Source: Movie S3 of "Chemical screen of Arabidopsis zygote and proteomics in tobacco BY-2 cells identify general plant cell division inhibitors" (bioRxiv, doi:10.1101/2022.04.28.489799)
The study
The authors screen chemical libraries on Arabidopsis zygotes growing in cultured ovules, looking for compounds that affect plant cell division, then examine selected compounds in tobacco BY-2 suspension cells and other plants by live imaging and proteomics.

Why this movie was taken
To examine the selected compounds in a cell type and species other than the Arabidopsis zygote. The cells are the tobacco BY-2 strain BY-GTRC, in which microtubules and centromeric histone are labelled; from the appearance, green should be microtubules and magenta centromeric histone (colours not stated in the text available). Four labelled panels: DMSO (solvent control, top left), oryzalin (known microtubule inhibitor, top right), PD-180970 (bottom left) and PP2 (bottom right). In animals, PD-180970 and PP2 inhibit the tyrosine kinases Bcr-Abl and Src. Doses for this movie are not given in the text available. Maximum intensity projections, one every 10 min; printed clock (h:min) runs from 00:00 to 07:00, counted from the first frame. Scale bar 100 µm. Cells in suspension culture can change position.

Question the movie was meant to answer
How do microtubules, labelled centromeres and cell division in BY-2 cells behave over time under each treatment, compared with the solvent control?

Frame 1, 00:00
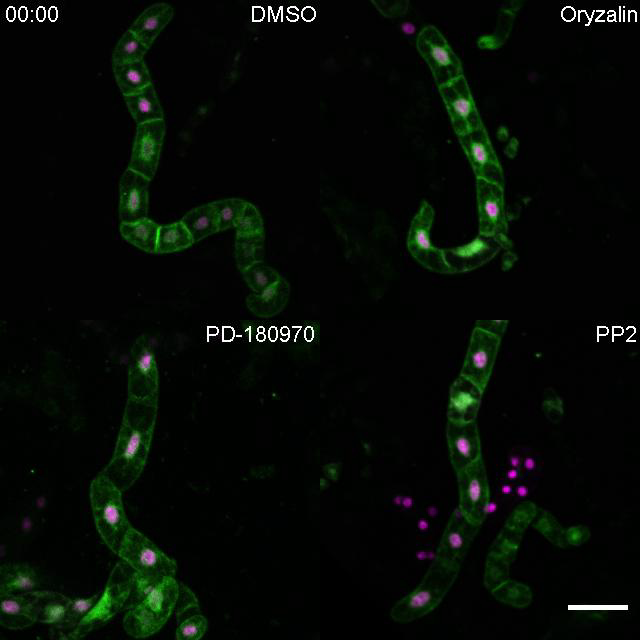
Tobacco BY-2 cells grow as files because each cell divides across the file's long axis and the daughters stay joined at the new wall. Their microtubules are rebuilt through the cycle. Cortical arrays guide wall deposition in interphase, a preprophase band marks the future division site, a spindle separates the chromosomes, and a phragmoplast expands outward to build the cell plate. Labelled centromeric histone marks the kinetochore regions, so it reports nuclear position and, in mitosis, chromosome alignment and separation. Oryzalin binds plant tubulin and blocks polymerization. The experiment asks whether PD-180970 and PP2, known as animal tyrosine kinase inhibitors, also disturb division, and at which step.

At the first time point most cells in all four treatments look like interphase or pre-mitotic cells, with one compact centromere-labelled nucleus and tubulin at the cortex and around the nucleus. Two neighbouring control cells have elongated perinuclear tubulin, possibly preparing for mitosis, and a strong tubulin line between another control pair is probably a late phragmoplast or a recent division site. One oryzalin cell and one PP2 cell hold a dense central tubulin mass without a distinct centromere signal, perhaps mitotic. At this scale, polymer and unassembled tubulin are hard to separate, so no drug effect can yet be assigned.

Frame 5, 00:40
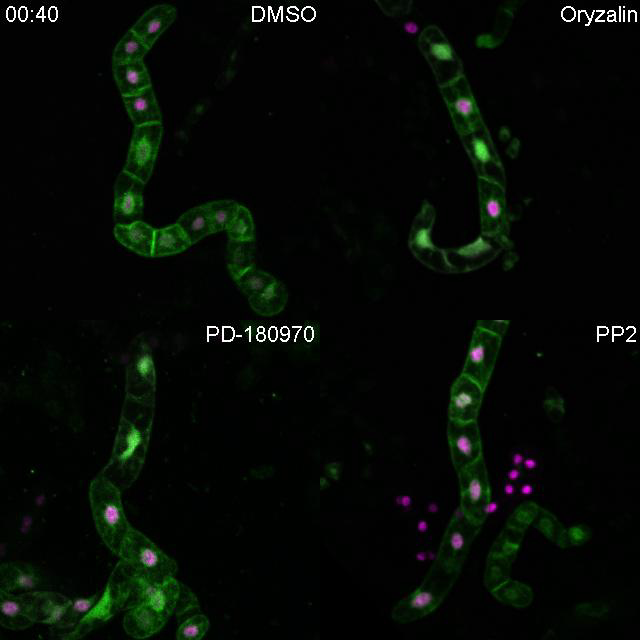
Several drug-treated cells enter mitosis, probably through nuclear envelope breakdown. In oryzalin, three cells switch one after another, near 00:10, 00:20 and 00:30. Each compact centromere-labelled nucleus loses its distinct signal within one interval as tubulin fills its place, probably because the envelope opens, soluble nuclear histone disperses and cytoplasmic tubulin enters. The tubulin stays a smooth mass without a bipolar spindle, as expected if oryzalin blocks polymerization but not mitotic entry.

Two PD-180970 cells switch similarly by 00:20. In one, tubulin then becomes a bent, irregular mass, suggesting a misshapen spindle, though fibres are unresolved.

In PP2, the cell with the dense tubulin mass is already leaving mitosis. Its centromere signal resolves into two bodies by 00:10–00:20, about 17 µm apart, which brighten and close to about 13 µm by 00:40 with no visible new wall. Sister chromosome sets have probably separated without cytokinesis.

Control cells show no clear division, so normal timing is still missing. Their strong tubulin line persists unchanged and does not expand, favouring a completed, probably recent cross-wall over an active phragmoplast.

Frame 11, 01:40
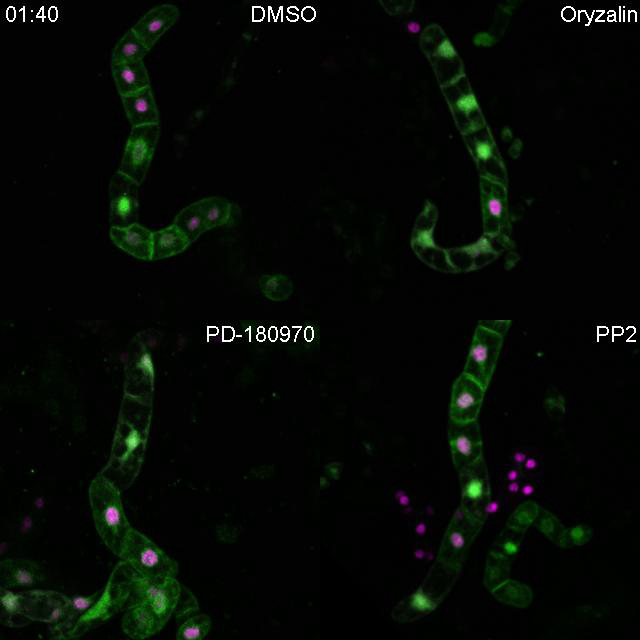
A control cell now marks its division site and enters mitosis. Between 00:40 and 01:10 its cortical tubulin narrows to paired spots flanking the nucleus, a preprophase band seen edge-on, while tubulin builds up around the nucleus. The band fades by 01:20, and at 01:30 the compact centromere signal gives way to a dense tubulin body elongated along the file, probably a spindle. This order fits the known loss of the band as the envelope breaks down [PMC4410512]. The far end of this file drifts out of view, so its fading is not cell death.

In oryzalin, a fourth cell switches near 01:20 without a recognizable band, while the earlier three still lack compact centromere signals or daughters after about an hour. This fits prolonged mitotic arrest, with entry intact. Both mitotic PD-180970 cells also remain undivided; the bent tubulin mass becomes irregular, with strands radiating from it, and a lower-left cell probably enters mitosis too.

In PP2, two cells enter near 01:30. One first forms a sharp preprophase band, lost on entry, and the cell above is forming one, so PP2 blocks neither band assembly nor entry. The cell that left mitosis earlier still has no new wall.

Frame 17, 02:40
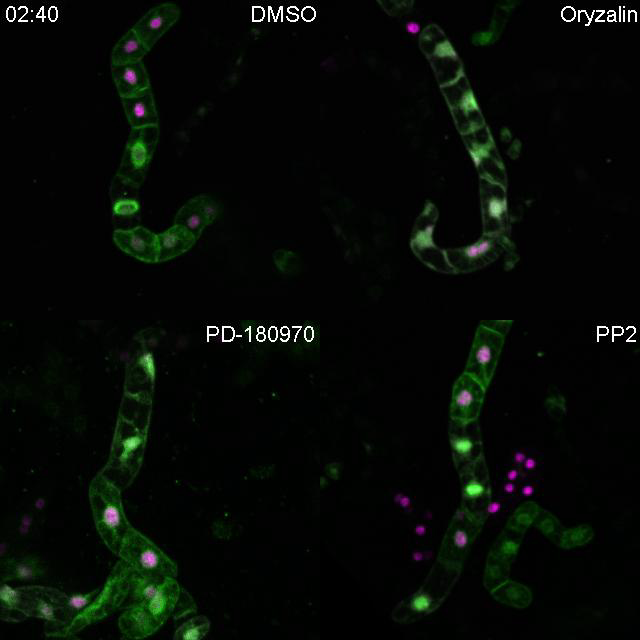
The control cell completes spindle stage and starts cytokinesis, giving the missing normal timing. Its spindle-like tubulin body persists from about 01:30 to 02:20, flattens across the file by 02:30, and becomes a hollow ring by 02:40. This is a phragmoplast, whose microtubules clear from the centre as the cell plate grows outward. The neighbouring cell forms a preprophase band around 02:00–02:30, then loses it by 02:40 as tubulin condenses around its nucleus, so it is in prophase.

In oryzalin, another cell loses its centromere signal by 02:40. The cell at the bend gradually regains one from about 02:10, as an irregular, lobed nucleus without a new wall. This suggests mitotic slippage: exit without segregation or cytokinesis. Some of the final jump may be display scaling.

In PP2, one mitotic cell keeps a compact, transverse tubulin body from about 01:50, and a second enters near 02:10, losing its preprophase band, and forms a similar one. Both measure about 25 by 18 µm, close to the control spindle, and neither opens into a ring. They are probably spindles of normal size held before anaphase. The PD-180970 cell's misshapen mass persists beyond two hours, well past the control's mitosis, and a cell in the lower cluster enters near 01:50.

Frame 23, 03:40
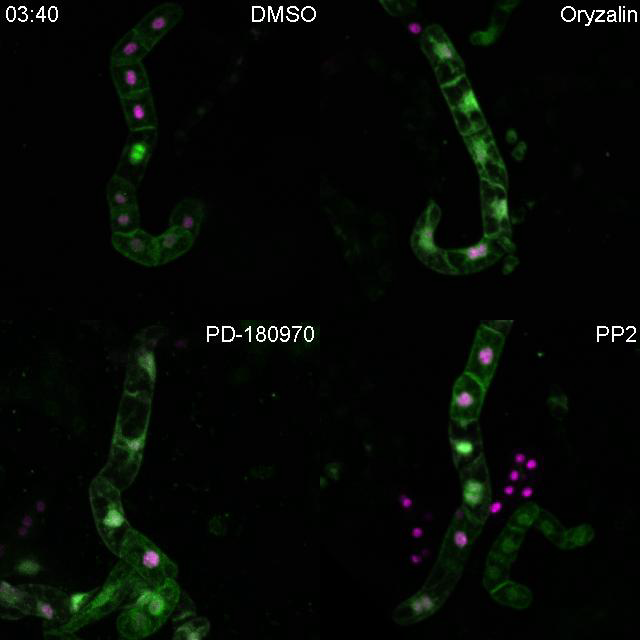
The control file completes one division and advances a second. The phragmoplast ring widens toward the side walls by 02:50 and is dismantled by 03:00, its tubulin shifting to both sides. Centromere signal returns in two daughter nuclei by 03:30, about 28 µm apart, with a cross-wall between them. The neighbouring cell forms a spindle by 02:50, and its tubulin divides into two bars by 03:40, probably anaphase or an early phragmoplast. Each spindle lasts about 50–60 min.

PP2 slows mitosis rather than blocking exit. The spindle that formed first elongates along the file at 03:10, about 100 min after entry, and becomes a paler two-lobed body by 03:30, probably delayed anaphase. The next, formed at 02:20, is still compact. The cell at the file's end loses its dense tubulin and regains faint, paired centromere signal without a visible wall.

In PD-180970, cells enter mitosis near 02:50 and 03:10 but form only irregular tubulin masses. The older mass shrinks without recognizable daughter nuclei, suggesting spindle collapse. A lower-left cell that held diffuse tubulin from the start regains one compact centromere signal by 03:40, probably slippage.

Oryzalin-treated cells remain undivided, and the lobed nucleus persists, supporting slippage.

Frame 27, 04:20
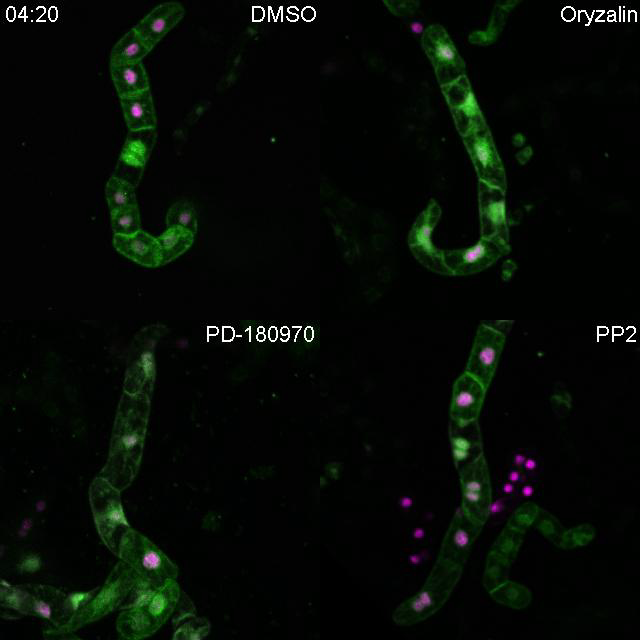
The second control cell completes cytokinesis, repeating the normal sequence. Its separated tubulin bars give way to a narrow phragmoplast at 03:50, which expands with bright edges by 04:00 and is dismantled by 04:20, leaving tubulin around two daughter positions. Anaphase to disassembly takes about 40 min.

PP2 cells can separate chromosomes, but cytokinesis appears to fail. The paler two-lobed body regains two closely spaced centromere signals by 04:10–04:20, with no wall visible between them, probably giving a binucleate cell or a lobed nucleus. The compact transverse spindle above splits into two lobes from 04:00, suggesting delayed anaphase, but no phragmoplast ring follows. The end cell's lobed nucleus sharpens, also without a wall.

In PD-180970, the older shrunken mass regains faint centromere signal as one small body by 04:20, so spindle collapse probably led to slippage. The neighbouring mass becomes more diffuse.

In oryzalin, the uppermost cell also begins to regain centromere signal without dividing, consistent with further slippage.

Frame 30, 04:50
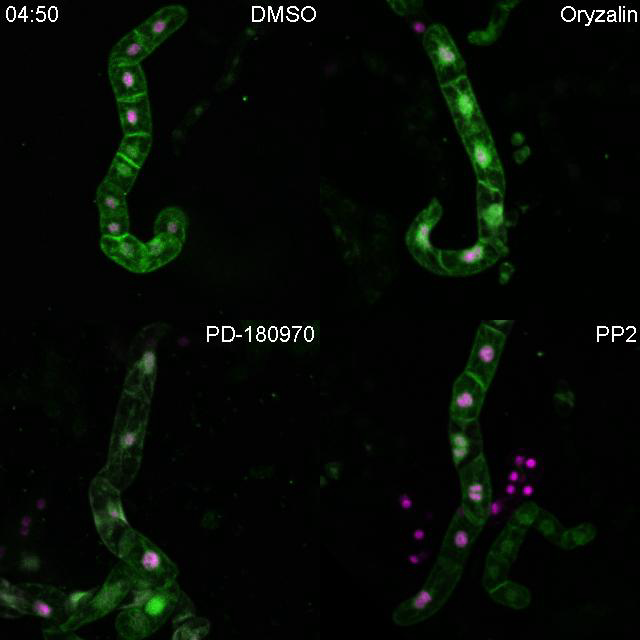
The control cell's daughters are re-forming interphase nuclei and cortical arrays. Tubulin left around the two daughter positions thins, and by 04:40–04:50 a sharp double tubulin line flanks the new cross-wall, probably cortical microtubules on its two faces. Weak centromere signal returns in both daughters by 04:50, about 30 min after phragmoplast disassembly. The panel-wide dimming at 04:30 is a display change.

In PP2, the cell with the delayed two-lobed spindle regains centromere signal in both lobes by 04:50. They lie about 20 µm apart with no visible wall, so this cell too has probably separated chromosomes without completing cytokinesis. The neighbour's paired bodies also remain undivided by a wall and have moved closer, to about 15 µm, whereas the older control daughters stayed roughly twice that distance apart.

In PD-180970, another cell in the lower cluster replaces its centromere-labelled nucleus with dense tubulin between 04:30 and 04:40, so entry still occurs. The diffuse mass above shrinks around one faint centromere-labelled body, another probable slippage.

In oryzalin, faint centromere signal strengthens in several cells without division, extending slippage.

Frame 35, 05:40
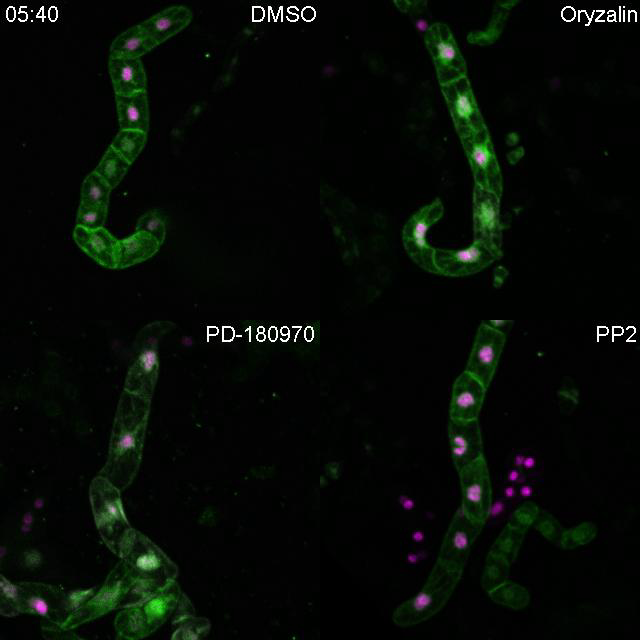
PP2-treated cells are returning to interphase without a partition. In the cell whose spindle divided late, perinuclear tubulin falls while the centromere signal brightens into two lobes, now curved like a horseshoe. Below it, the paired centromere bodies draw into one compact, lobed mass. With no visible wall between them, sister nuclei can come together and perhaps fuse, although overlap in projection could look the same.

In PD-180970, another cell loses its compact centromere signal to dense tubulin between 04:50 and 05:00, and remains an undivided oval mass at 05:40. The lower-cluster cell that entered near 04:40 is also undivided after an hour. The uppermost cell regains centromere signal as one body, probably slippage.

More oryzalin cells rebuild single nuclei: centromere signal strengthens in the second and third cells, while the fourth cell's tubulin mass becomes diffuse.

Control cells begin no new division. The youngest daughters' double tubulin line fades toward an ordinary cross-wall signal as their cortical arrays mature.

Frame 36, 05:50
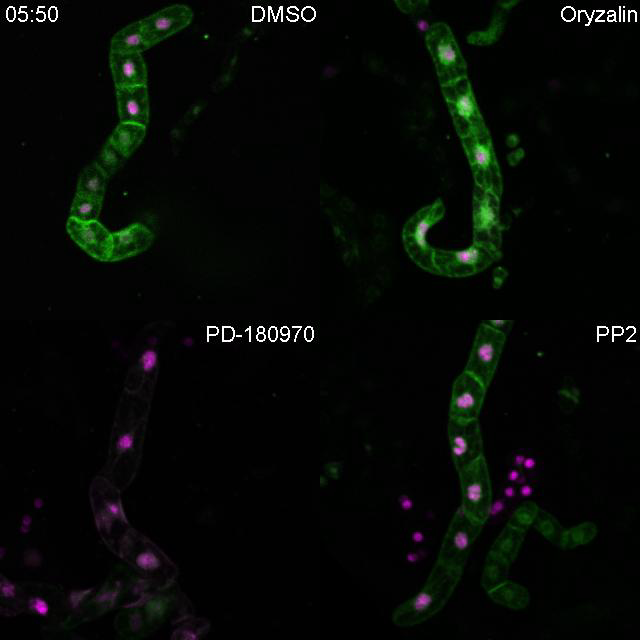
The PD-180970 cells probably did not lose their microtubules in this interval, although tubulin signal drops sharply in every cell of that panel, including the neighbouring cluster and background cells. Depolymerization would release tubulin into the cytoplasm and leave a diffuse glow, so a uniform loss within 10 min, with centromere signal and cell outlines still in place, points to a detection or display change. Centromere signal now stands out in the cell with the oval tubulin mass, but the missing tubulin may simply have unmasked it, so this is not yet evidence of a re-formed nucleus. No PD-180970 cell has visibly divided.

In PP2, the horseshoe-shaped nucleus and the lobed nucleus below it persist without a wall, so nuclear shape is not rounding up quickly after failed cytokinesis. Oryzalin cells keep single nuclei, and the fourth still lacks a clear centromere signal. Control cells begin no division; the end cell fades from view as the file shifts, which does not indicate death.

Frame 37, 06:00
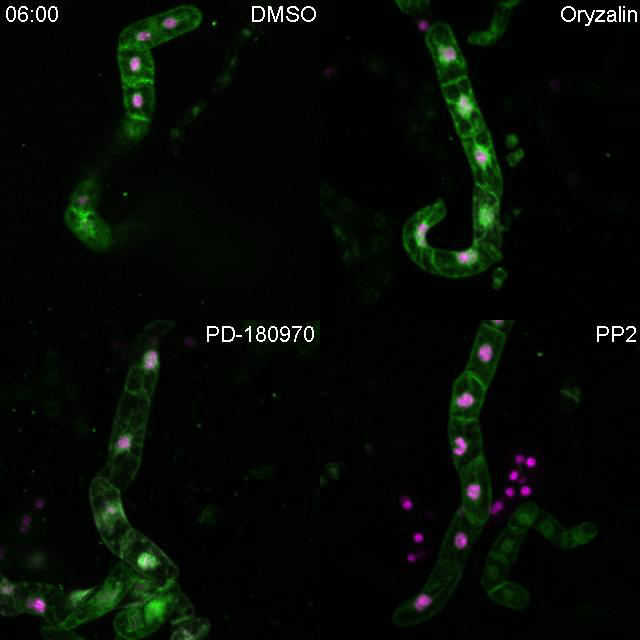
The PD-180970 cells still have their tubulin. Signal returns throughout the panel within one interval, at the cortex, in cytoplasmic strands and around nuclei, which supports a detection or display change at 05:50 rather than depolymerization. The cell that held the oval mass keeps dense tubulin at its centre, and its centromere signal stays well below its interphase level, so an hour after entry it is probably still arrested in mitosis. The bent-mass cell above instead carries a bright, compact centromere-labelled body, as expected of a rebuilt nucleus. A lower-cluster cell still holds a bright, undivided tubulin mass, consistent with continuing arrest.

The middle of the control file probably tilts out of the imaged depth: several cells blur or vanish together while those above keep sharp nuclei and cross-walls. The broader tubulin band at one upper cross-wall is probably cortical signal seen obliquely, not a new phragmoplast.

PP2 cells keep their horseshoe-shaped and lobed nuclei without new walls, and oryzalin cells remain undivided, so neither has visibly resumed division.

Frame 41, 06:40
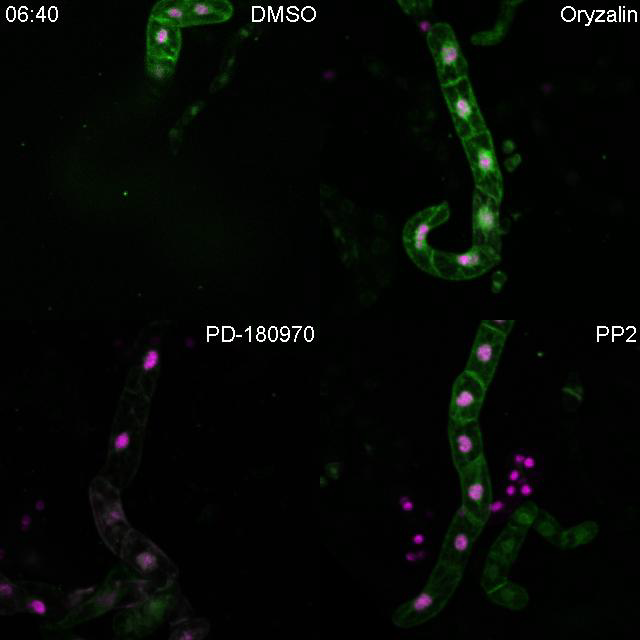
The PP2 cells are remodelling their nuclei in interphase rather than repairing the failed division. The horseshoe-shaped nucleus stays open until about 06:20, then fills into a compact body with only a shallow notch by 06:40, while the lobed nucleus below remains single. Closely apposed sister nuclei may be merging, or one lobed nucleus may be rounding up; rotation in projection could also hide the gap. Neither cell builds a wall.

In oryzalin, nuclear rebuilding continues without division. Centromere signal becomes clearer in the second and third cells, the curled end cell keeps an elongated, lobed nucleus, and the fourth stays diffuse.

PD-180970 cells again lose tubulin signal throughout the panel within one interval, as at 05:50, so this is probably detection or display, not depolymerization. With tubulin dimmed, the cell that held the oval mass shows only about half the centromere signal of the rebuilt nucleus in the bent-mass cell, and no partition, so it has probably not slipped out of mitosis.

The control file drifts out of the imaged region, and its visible cells stay in interphase.

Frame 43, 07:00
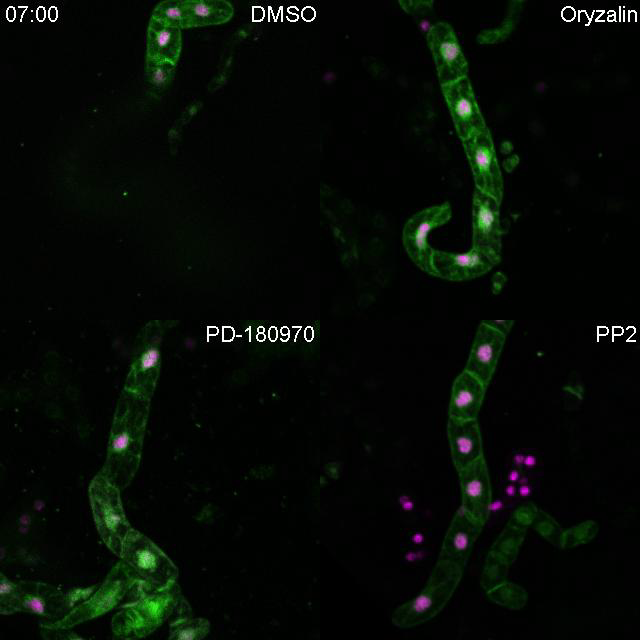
In oryzalin, nuclear rebuilding probably reaches the last arrested cell. The fourth cell, which lost its compact centromere signal near 02:40, shows that signal more clearly within its central tubulin by 07:00, still without a partition. The other cells took about three and a half to four hours from entry to a visible single nucleus, and this one is following the same course. Entry followed by slow return to one nucleus is what slippage without a spindle predicts.

PD-180970 cells regain cortical, strand-like and perinuclear tubulin together by 06:50 and keep it, again supporting a detection or display change at 06:40. The cell that held the oval mass keeps one rounded, tubulin-rich body with low centromere signal two hours after entry, so it probably remains arrested. Its neighbour at the bend has only weak centromere signal in diffuse tubulin, so its nucleus is probably poorly re-formed.

In PP2, the former horseshoe nucleus stays compact and slightly notched, and no new wall appears. Control cells remain in interphase.

Overall, control cells divide, while the followed mitotic cells in all three treatments end undivided. PP2 probably permits chromosome separation but disrupts cytokinesis, whereas PD-180970 disturbs the spindle earlier.

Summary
Dividing BY-2 cells convert interphase microtubules into a preprophase band, a spindle, then a phragmoplast that builds the new cross-wall. In DMSO, one cell shows a band by 01:10, a spindle near 01:30 and a phragmoplast ring at 02:40, dismantles it by 03:00, and has two daughter nuclei by 03:30. Its neighbour repeats the spindle and phragmoplast sequence from 02:50 to 04:20. Each spindle lasts about 50–60 min.

Oryzalin-treated cells lose compact centromere signal from 00:10 onward, so they still enter mitosis, but their tubulin forms no bipolar spindle. They regain single, sometimes lobed nuclei, mostly about 3.5–4 h after entry, probably through mitotic slippage.

PD-180970-treated cells form irregular tubulin masses without visible division. Some regain one centromere-labelled body, from about 03:40; one that entered at 05:00 still looks arrested at 07:00.

PP2-treated cells form preprophase bands and compact spindles of about control size, but hold them for about 100–110 min after entry. The two best-resolved spindles elongate at 03:10 and 04:00. Counting the first cell (00:10) and the end cell (03:40), four cells show paired centromere bodies by 04:50, with no phragmoplast ring or new wall. These become single compact or lobed nuclei by 07:00.

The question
The movie answers partly. Control cells divide (02:40, 04:50), whereas no followed mitotic cell completes division under the three inhibitors. Oryzalin prevents visible spindle formation. PD-180970 gives misshapen tubulin masses (02:40), then slippage or continued arrest. PP2 leaves the preprophase band (01:20) and spindle assembly standing, prolongs the spindle stage (02:40), and probably allows chromosome separation without cytokinesis (00:40, 04:50–07:00). Mitotic entry remains possible in all three.

Few cells are followed, only two control divisions are seen from spindle to daughters, and doses are not given. Individual kinetochores are unresolved, so small alignment or segregation errors cannot be judged, and a phragmoplast lasting under 10 min could be missed. The PD-180970 tubulin losses at 05:50 and 06:40 affect that panel alone and are probably detection or display changes. The movie cannot identify either compound's plant target.

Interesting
1. PP2's paired centromere bodies begin about 20 µm apart and draw together, one pair through a horseshoe (04:50–07:00), whereas control daughters move to about 40 µm. Sister nuclei may merge when no phragmoplast or plate separates them, giving one doubled genome. Confidence is low to moderate, since lobed nuclei could simply round up. Three-dimensional imaging of a nuclear-envelope marker, plus DNA content and centromere counts, would test this.

2. PP2 cells mark the division site with a preprophase band, build a spindle, pause, and then reach anaphase without a visible phragmoplast. In the study's 30-second PP2 recording of another BY-2 cell, the half-spindles part but leave only a central microtubule clump that fades without expanding. One target might act in both spindle timing and phragmoplast assembly, or PP2 might hit several. I am fairly confident of the delay, less so of the mechanism. PP2 added before or after anaphase, with a cell-plate marker, would separate the steps.

3. Oryzalin-treated cells that entered at different times rebuild nuclei after similar delays, mostly about 3.5–4 h, as if a timer counted from entry and the checkpoint arrest weakened. Confidence is moderate, because returning centromere signal is gradual and display varies. Cyclin B and nuclear-envelope reporters, followed in many cells, would show whether slippage accompanies cyclin loss.

